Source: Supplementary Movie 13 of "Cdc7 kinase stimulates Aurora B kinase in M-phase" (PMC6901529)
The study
The authors ask whether Cdc7, a kinase known for its role in starting DNA replication, also has a role in mitosis and in the spindle assembly checkpoint. They use kinase assays, inhibitors and cell lines in which Cdc7 can be rapidly removed.

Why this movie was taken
It is the no-auxin condition of a pair filmed in paclitaxel, a drug that stabilises microtubules. The cells are human HCT116, clone #2, with Cdc7 tagged with mClover and an auxin-inducible degron; without auxin, the tagged Cdc7 is not deliberately degraded. Cells were synchronised with thymidine, released for 7.5 h, then given 10 nM paclitaxel. The movie is a single greyscale panel that looks like transmitted light, with no fluorescence colour evident in the frames examined. The printed clock runs from 00:00:00 to 06:24:35, apparently h:min:s, over 40 frames, so about 10 min apart. Whether clock zero is the moment of drug addition is not stated. No scale is given.

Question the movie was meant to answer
How do individual cells behave over time in paclitaxel when Cdc7 is left in place, and how long do they spend in M-phase?

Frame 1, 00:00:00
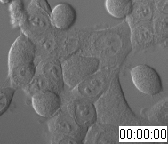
These are human HCT116 colon carcinoma cells, growing as a flat epithelial patch and moving through the cell cycle partly in step after thymidine release. On entering mitosis, such a cell breaks down its nuclear envelope, disassembles its nucleoli, loosens its adhesions and rounds up as its actomyosin cortex stiffens. Kinetochores not properly attached to spindle microtubules generate the checkpoint signal that restrains APC/C, keeping cyclin B and securin intact. Paclitaxel stabilises microtubules and disturbs attachment and tension, so the checkpoint should hold cells in M-phase; they may later divide, often abnormally, slip out undivided, or die. The experiment asks how long that hold lasts with Cdc7 present, the baseline for judging its removal.

The population is now mixed. Most cells are in interphase, spread against neighbours with nuclear outlines and nucleoli intact. About four are rounded and thick, giving steep relief in this transmitted-light contrast, and show no nucleus, so they are probably already mitotic; when they entered is unknown. The angular cell mid-patch and the broad tapering one below it also lack a clear nucleus while still spread, possibly because their envelopes have just broken down, though focus could hide a nucleus. Neither chromosomes nor Cdc7 can be followed here, so shape and nuclear reappearance must serve as the readout.

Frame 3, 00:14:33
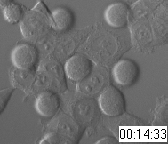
A wave of cells is entering mitosis, as expected of a population released together from thymidine, and 10 nM paclitaxel is not preventing entry. The angular mid-patch cell and the tapering cell below it have both pulled in and rounded within about 15 minutes, supporting the earlier suspicion that their envelopes had just broken down. The elongated cell at the patch's left edge has also become a sphere, bringing the clearly rounded cells to about seven.

Such rapid rounding probably reflects Cdk1-driven loss of focal adhesions, RhoA-driven cortical contraction and rising osmotic pressure. The tapering cell is still drawn out at its ends, where remaining attachments probably hold it. The oval cell beside the patch became spherical within five minutes, then moved against the patch, perhaps pulled by residual contacts. In the upper left, a nucleated cell is thickening and its nucleoli have faded, so it is probably in prophase. No cell has visibly divided, so these newly rounded cells provide approximate start times for measuring M-phase.

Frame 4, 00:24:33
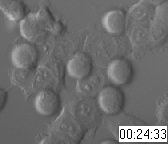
The mitotic wave is still recruiting cells, and most of those already rounded are being held there, though one has already lost its sphere. The nucleated cell at upper left has thickened and lost its visible nucleus, supporting the prophase reading and suggesting that its envelope broke down in this ten-minute interval. At the left border, a formerly tapered cell now shows a rounded edge, so it is probably entering too.

The tapering cell has finished becoming a sphere, and the mid-patch cell has pulled in its remaining corners, as expected when the last adhesions give way and cortical tension dominates. None of these spheres shows a cleavage furrow. That fits an active checkpoint, but the newest entrants have been in M-phase too briefly to distinguish drug arrest from normal metaphase.

The round cell beside the upper-left cell collapsed within ten minutes into ragged, ruffled remains. As it was a smooth, nucleus-free sphere from clock zero, this is probably the first exit from M-phase, with its cortex unstable as it respreads. With no clear nucleus or daughter pair, I cannot yet tell division from slippage or death.

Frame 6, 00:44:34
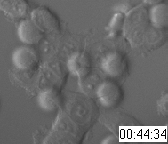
More cells are now losing their mitotic shape, while most round cells remain held. The round cell against the right-hand island stretched into a pear within ten minutes, then became a narrow, lobed body with a second, out-of-focus body just above it. That is too large and ordered a change for ordinary cortical flicker, and it fits anaphase elongation followed by uneven or tilted cytokinesis. Exit without complete division, or blebbing toward death, remains possible until nuclei or separate daughters appear. It was round from clock zero and still round at 00:24, so its M-phase lasted at least about 25 minutes, if it was mitotic then.

The mid-patch cell and its right-hand neighbour have become uneven but show no convincing furrow. At the far right edge another cell rounded up between 00:24 and 00:34, so entry continues and gives another start time to follow.

The ragged upper-left body has smoothed into a low oval, and the corner cell has flattened and again shows nucleolus-like spots. Both suggest interphase-like spreading, though the corner cell's earlier mitosis is unproven.

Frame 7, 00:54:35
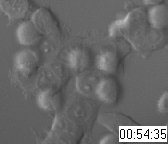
The cell against the right-hand island is probably leaving M-phase. Within ten minutes its narrow, lobed body has become a lower, bent form drawn along its neighbour's edge. That fits falling Cdk1 activity, a softening cortex and rebuilt adhesions, and makes progressive blebbing toward death less likely. The out-of-focus body above it can no longer be followed as a separate cell, so I cannot tell two daughters from one undivided cell, and no nucleus is visible yet.

Most other rounded cells remain thick and without a visible nucleus or a convincing furrow. The mid-patch cell has now been held for at least 40 minutes, still short enough to overlap with an unperturbed mitosis. The left-border cell has become rough and bulges at its lower side, which could be early shape change at exit or only cortical instability.

At the far right edge, the lower cell has exchanged its ruffled margin for a smooth, raised one, as expected if it is rounding into mitosis.

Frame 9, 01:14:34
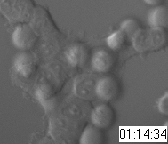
The population is still feeding cells into mitosis, while those that entered earlier stay held. The spread cell at the patch's lower right, which showed no clear nucleus, became a smooth sphere within ten minutes and is still round. A neighbour just below it is also thick and rounded by 01:04. That speed fits Cdk1-driven adhesion release and cortical contraction, and it puts the lower-right cell's rounding near 00:54–01:05.

The mid-patch cell has now been round for at least an hour, and neither it nor its right-hand neighbour shows a convincing furrow. This is probably becoming long for an unperturbed mitosis, so checkpoint delay is more plausible, though not proven.

Beside the right-hand island, the bent cell has gathered into a compact body, so my inference of steady respreading was premature. A second raised body now lies behind it. The island's upper cell domes up and loses its visible nucleus by 01:04, and by 01:14 only two nucleated cells remain in the island, so this body is more likely that cell rounding into mitosis than a daughter.

At upper left, the oval cell showed a nuclear outline, then flattened into the sheet, supporting interphase. The lower-left round cell has drawn out downward, possibly starting to exit.

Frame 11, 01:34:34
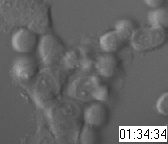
The checkpoint hold is breaking in several cells almost together, so 10 nM paclitaxel is delaying these cells rather than holding them all. The mid-patch cell is taller and creased at 01:24 but in one piece, then by 01:34 is replaced by three raised lobes, two of them still bridged. That fits APC/C activation followed by an attempted three-way cytokinesis; 10 nM paclitaxel induces multipolar spindles in other human cells (PMC10602348). Without visible chromosomes, lobing during exit without anaphase remains possible. The cell split about 70–90 minutes after it rounded, and at least 85 minutes after it was first seen spread and nucleus-free.

Its right-hand neighbour is broader and lobed, probably exiting too. The sphere beside the central nucleated cell collapsed within ten minutes into small raised lobes, with ruffles beyond. That fits exit with respreading, though death is possible.

The lower-left cell showed two bodies, then flattened along the patch edge, consistent with exit and perhaps division. The two left-border cells stay rounded, while a flat upper-left cell has thickened into a spindle shape, possibly entering mitosis.

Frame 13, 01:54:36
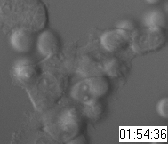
The checkpoint hold keeps giving way, and cells that left M-phase are rebuilding interphase attachments. The mid-patch cell's three lobes stand as three separate rounded bodies at 01:44, strengthening the three-way reading, then sink into the sheet by 01:54 as Cdk1 substrates are presumably dephosphorylated and adhesions reform. Their low borders no longer show whether three daughters survive or some furrows regress. Its right-hand neighbour stays thick until 01:44, then becomes angular with a thin apron beyond it, so it exits later. Beside the central nucleated cell, the small lobes become one smooth, broad body, which argues against death but leaves division unproven.

The lower-right sphere becomes ragged and lower by 01:44. If this is exit, it was rounded for only about 30–50 minutes, so delay varies between cells. A raised, lumpy body appearing over the lower patch could be its daughter, a shifted neighbour or a new entrant.

The spindle-shaped upper-left cell rounds to an oval with a trailing attachment, supporting mitotic entry near 01:34–01:44. Both left-border cells stay round, probably held for about 90 minutes or more.

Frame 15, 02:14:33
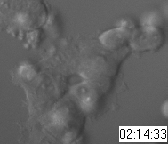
The last long-held cells at the left are now losing mitotic shape, one abruptly and one more gradually. The upper left-border cell was still a sphere at 02:04, after probably 100 minutes or more of hold, but by 02:14 a ragged cluster of blebs lies at and beside its place, with a raised lump over the adjoining sheet. Violent cortical blebbing can accompany anaphase and cytokinesis, when contractility is poorly balanced, but also apoptosis, so its fate is open. The lower one formed two unequal lobes by 02:04, then a smaller, compact body, suggesting exit and possibly division.

The upper-left oval cell rounded further by 02:04. By 02:14 its place is empty and a thick, blurred body stands against the sheet's margin beside it. This is probably the same cell displaced and out of focus, so I cannot score it as having left M-phase.

Earlier exiters continue respreading: the broad body beside the central nucleated cell and the mid-patch's right-hand neighbour flatten into a smooth, shared edge, favouring survival. Their nuclei and daughter number remain unclear.

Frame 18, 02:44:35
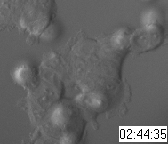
The cells that left M-phase are mostly recovering rather than dying. The upper left-border cell's blebs subside within ten minutes, giving a smoother lump, then a ruffled margin by 02:34. Apoptotic blebbing would be expected to progress to shrinkage or fragments, so this looks more like unstable cortical contraction during exit; division remains unproven. The thick body beside it becomes a smooth, rounded dome against the sheet's margin by 02:44, so the former oval cell, if this is it, is still rounded after about an hour.

Respreading continues elsewhere. Beside the right-hand island, the oval cell loses height from 02:24, puts out ruffles and merges into the sheet by 02:44, leaving a compact body next to the island. It is probably the raised body that had lain behind the oval cell, now shifted forward. Ruffled lamellipodia along the patch's free edges suggest Rac-driven actin protrusion and renewed adhesion, and nucleolus-like spots in the left part of the sheet indicate interphase there.

The lower left-border body does not spread after its lobed stage but stays thick and round, somewhat narrower than the earlier sphere. It may be a slow-spreading daughter or undivided post-mitotic cell, or may still be in M-phase. The small central nucleated cell gathers into a lumpy body and its nucleolus becomes unclear, perhaps entering mitosis or being squeezed upward.

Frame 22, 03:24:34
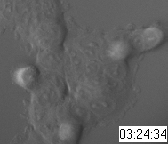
The population is largely returning to interphase, so the first mitotic wave seems to be ending in survival rather than death or indefinite arrest. In the patch, raised bodies sink over 20–30 minutes and nuclear outlines with nucleolus-like spots become visible. That fits falling Cdk1 activity, nuclear envelope reassembly and resumed rRNA transcription. Faint cell borders prevent me from telling daughters from multinucleated cells.

The longest clear hold ends on the right-hand island. The cell that rounded at the far right edge by 00:34 stays spherical until 02:44, shrinks to a raised knot, and by 03:14 has become a smooth dome with a nucleolus-like spot. It was rounded for about 130–160 minutes. The spot may belong to the nucleated island cell beneath it. The compact body beside the island stays raised throughout.

At the left border, a nuclear outline with a nucleolus-like spot appears inside the thick cell from about 03:04–03:14. If it is not a covered neighbour's, that cell has left M-phase without spreading, so poor reattachment is likelier than arrest or early death. At upper left, the rounded margin cell flattens by 03:04–03:14, and the sheet advances to meet the patch.

The lumpy central body flattens by 03:04 with nucleolus-like spots, which argues against my suggestion of mitotic entry.

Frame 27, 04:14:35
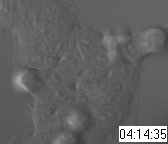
A cell beside the right-hand island is now leaving its rounded state, perhaps attempting to divide in three directions. It stays thick and round until 04:04, then within ten minutes becomes three raised lobes joined in a Y. Low-dose paclitaxel produces multipolar spindles in other human cells (PMC10602348), and several spindle midzones would recruit RhoA to several furrows at once. HCT116 cells slipping out of paclitaxel arrest also pass through cytokinesis-like shapes, after which most re-form one cell (PMC5081682), so lobes alone do not prove division. It was the compact body seen at 02:44, so it was round for at least 80 minutes. If it is also the raised body that appeared by the island at 01:14, it was held for nearly three hours.

At the patch's lower end, a rounded cell becomes lower and uneven by 03:44, when a second raised body appears below it. These may be daughters, or a neighbour rounding up.

The left-border cell remains thick with its nuclear outline still visible, and its inner side broadens into the sheet, favouring slow reattachment over early death. Elsewhere, cells close the gap within the patch by 03:54, and nucleolus-like spots persist, consistent with interphase adhesion and nuclear recovery.

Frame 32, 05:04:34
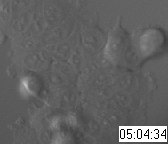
The Y-shaped cell has returned to interphase shape, apparently as one cell, so my reading of a three-way division was probably premature. Its lobes draw into one elongated body by 04:24, which flattens from 04:44. From 04:54 one nuclear outline with a nucleolus-like spot is visible in it, and by 05:04 it is spread with a tapering protrusion. If the lobes were furrows, they regressed, as happens when HCT116 cells escape paclitaxel arrest through a cytokinesis-like stage and reorganise into one cell (PMC5081682). Several nuclei could result, but only one outline is resolved here; mitotic slippage with transient blebbing, or a hidden daughter, would look similar.

In the lower patch, the raised cell stays rounded until 04:34, then becomes two adjacent lobes within ten minutes that persist to 05:04. That speed and stability favour anaphase and cytokinesis, so it was probably a mitotic cell rather than an earlier daughter. The raised body below it may be another mitotic cell.

The left-border cell stays thick but keeps its nuclear outline and is drawn inward, its rim stretched into a cord joined to the sheet, suggesting tension through adhesion rather than death. The right-hand island's dome remains raised, but its nucleolus-like spot has become unclear.

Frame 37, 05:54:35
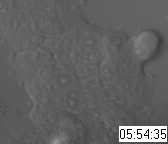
The left-border cell is finally rebuilding its interphase attachments, which argues against early death. It stays thick until 05:24, flattens to a low dome with a thin apron by 05:34, and by 05:54 has merged into the sheet. A nuclear outline with a nucleolus-like spot has been visible inside it since about 03:04–03:14, so its nucleus had probably re-formed more than two hours before it spread, and its long rounding overstates its M-phase; a covered neighbour's nucleus is the main alternative. Adhesion and Rac-driven protrusion probably limited the recovery.

In the lower patch, the two lobes join into one arch by 05:14–05:24, then sink into a broad dome with a curved, nucleus-like outline by 05:44. This weakens my reading of completed cytokinesis: the furrow may have regressed, or two daughters may overlap. A raised body persists below.

The former Y-shaped cell withdraws its tapering protrusion and flattens among nucleolated neighbours. Only the right-hand dome stays prominently round without a clear nucleus, so it could be a late mitotic cell or a poorly attached interphase one. No new cell clearly rounds up, consistent with the synchronised wave being nearly spent.

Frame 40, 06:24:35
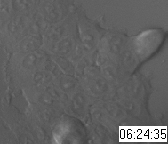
The last prominent right-hand round cell is re-engaging its surroundings, which favours a post-mitotic or poorly attached interphase cell over sustained arrest. It forms a point on its free side by 06:04, then stretches into a teardrop by 06:14, its lower margin pulled taut toward the sheet. No furrow appears. Renewed adhesion and a softer cortex probably let it spread, but without a visible nucleus its M-phase cannot be timed.

In the lower patch, the broad dome becomes taller and sharply bounded by 06:14–06:24, and its nucleus-like outline is no longer clear, so respreading there is not steady. The raised neighbour may have shifted into it or be rounding into mitosis; re-entry by a cell that has just exited would be surprisingly early.

Elsewhere, nucleolated cells persist and the left margin advances. With Cdc7 present, the traceable cells mostly show temporary, uneven delays, from about 30 minutes to more than two hours, followed by survival; division completeness remains unresolved.

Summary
Mitotic HCT116 cells dissolve their nuclear envelopes, loosen adhesions and round up. Badly attached kinetochores then restrain APC/C until the checkpoint is satisfied or fails, after which cells flatten and rebuild nuclei. Chromosomes and Cdc7 are not visible here, so shape and nuclear outlines stand in for these events.

A thymidine-released wave was entering M-phase from the start: about four cells were round at 00:00, about seven at 00:14, and more rounded until about 01:44. Most were still held at 00:54. From 01:24 to 02:14 many lost mitotic shape, some with lobes or blebs, and most then respread. A far-right cell stayed spherical until 02:44. By 03:24 much of the patch showed nucleolus-like spots and was closing its gaps. A few cells stayed thick later: one formed a Y at 04:14 and respread by 05:04, and the left-border cell, which showed a nuclear outline from about 03:04–03:14, flattened only at 05:34–05:54. At 06:24 most cells are in a flat, nucleated sheet, with two raised cells unresolved. No death was evident.

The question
The movie answers this partly. With tagged Cdc7 not deliberately degraded, cells entered M-phase in paclitaxel, were usually held temporarily, then exited and mostly survived. The clearest estimates of rounding are the mid-patch cell, 70–90 minutes (rounded 00:04–00:14, split 01:24–01:34); the lower-right cell, 30–50 minutes; the upper left-border cell, about 100–120 minutes (00:14–00:24 to 02:04–02:14); and the far-right cell, about 130–160 minutes (00:24–00:34 to 02:44–03:04). The Y cell was round for at least 80 minutes, and nearly three hours if traced back to 01:14. The shortest may overlap normal mitosis, and the start of paclitaxel exposure is unknown. Division and slippage cannot be reliably separated. In the drug-free, auxin-free field of the same series the rounded cells had flattened by about 02:00, so the later round cells here fit a drug delay. In the auxin-plus-paclitaxel field many cells also exited, but one stayed round to the end. Single fields cannot establish Cdc7's contribution; that needs many cells scored per condition.

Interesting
First, neighbours in the same drug were held for different times (about 30 minutes to more than two hours). Individual cells may differ in attachment errors or checkpoint strength. I am moderately sure, since timing relies on shape. Filming H2B with a cyclin B reporter, with and without an Mps1 inhibitor, would test this.

Second, two cells left the rounded state as three lobes. The mid-patch cell's lobes were three separate bodies at 01:44, whereas the Y cell of 04:14 was apparently one spread cell by 05:04, with one nuclear outline resolved. Both may have attempted multipolar cytokinesis, completed or not; HCT116 cells escaping paclitaxel arrest are known to pass through cytokinesis-like shapes and mostly re-form one cell (PMC5081682). Confidence is moderate for three lobes and low for their cause. Labelled centrosomes, chromosomes and anillin, filmed in three dimensions, would decide.

Third, the left-border cell lobed at 02:04, stayed round, showed a nuclear outline by 03:04–03:14 and flattened only after 05:24. Readhesion may therefore lag mitotic exit by more than two hours, so scoring roundness would overstate M-phase. Confidence is moderate: the nucleus could belong to a covered neighbour. A nuclear-import reporter filmed alongside paxillin would separate nuclear reassembly from adhesion.

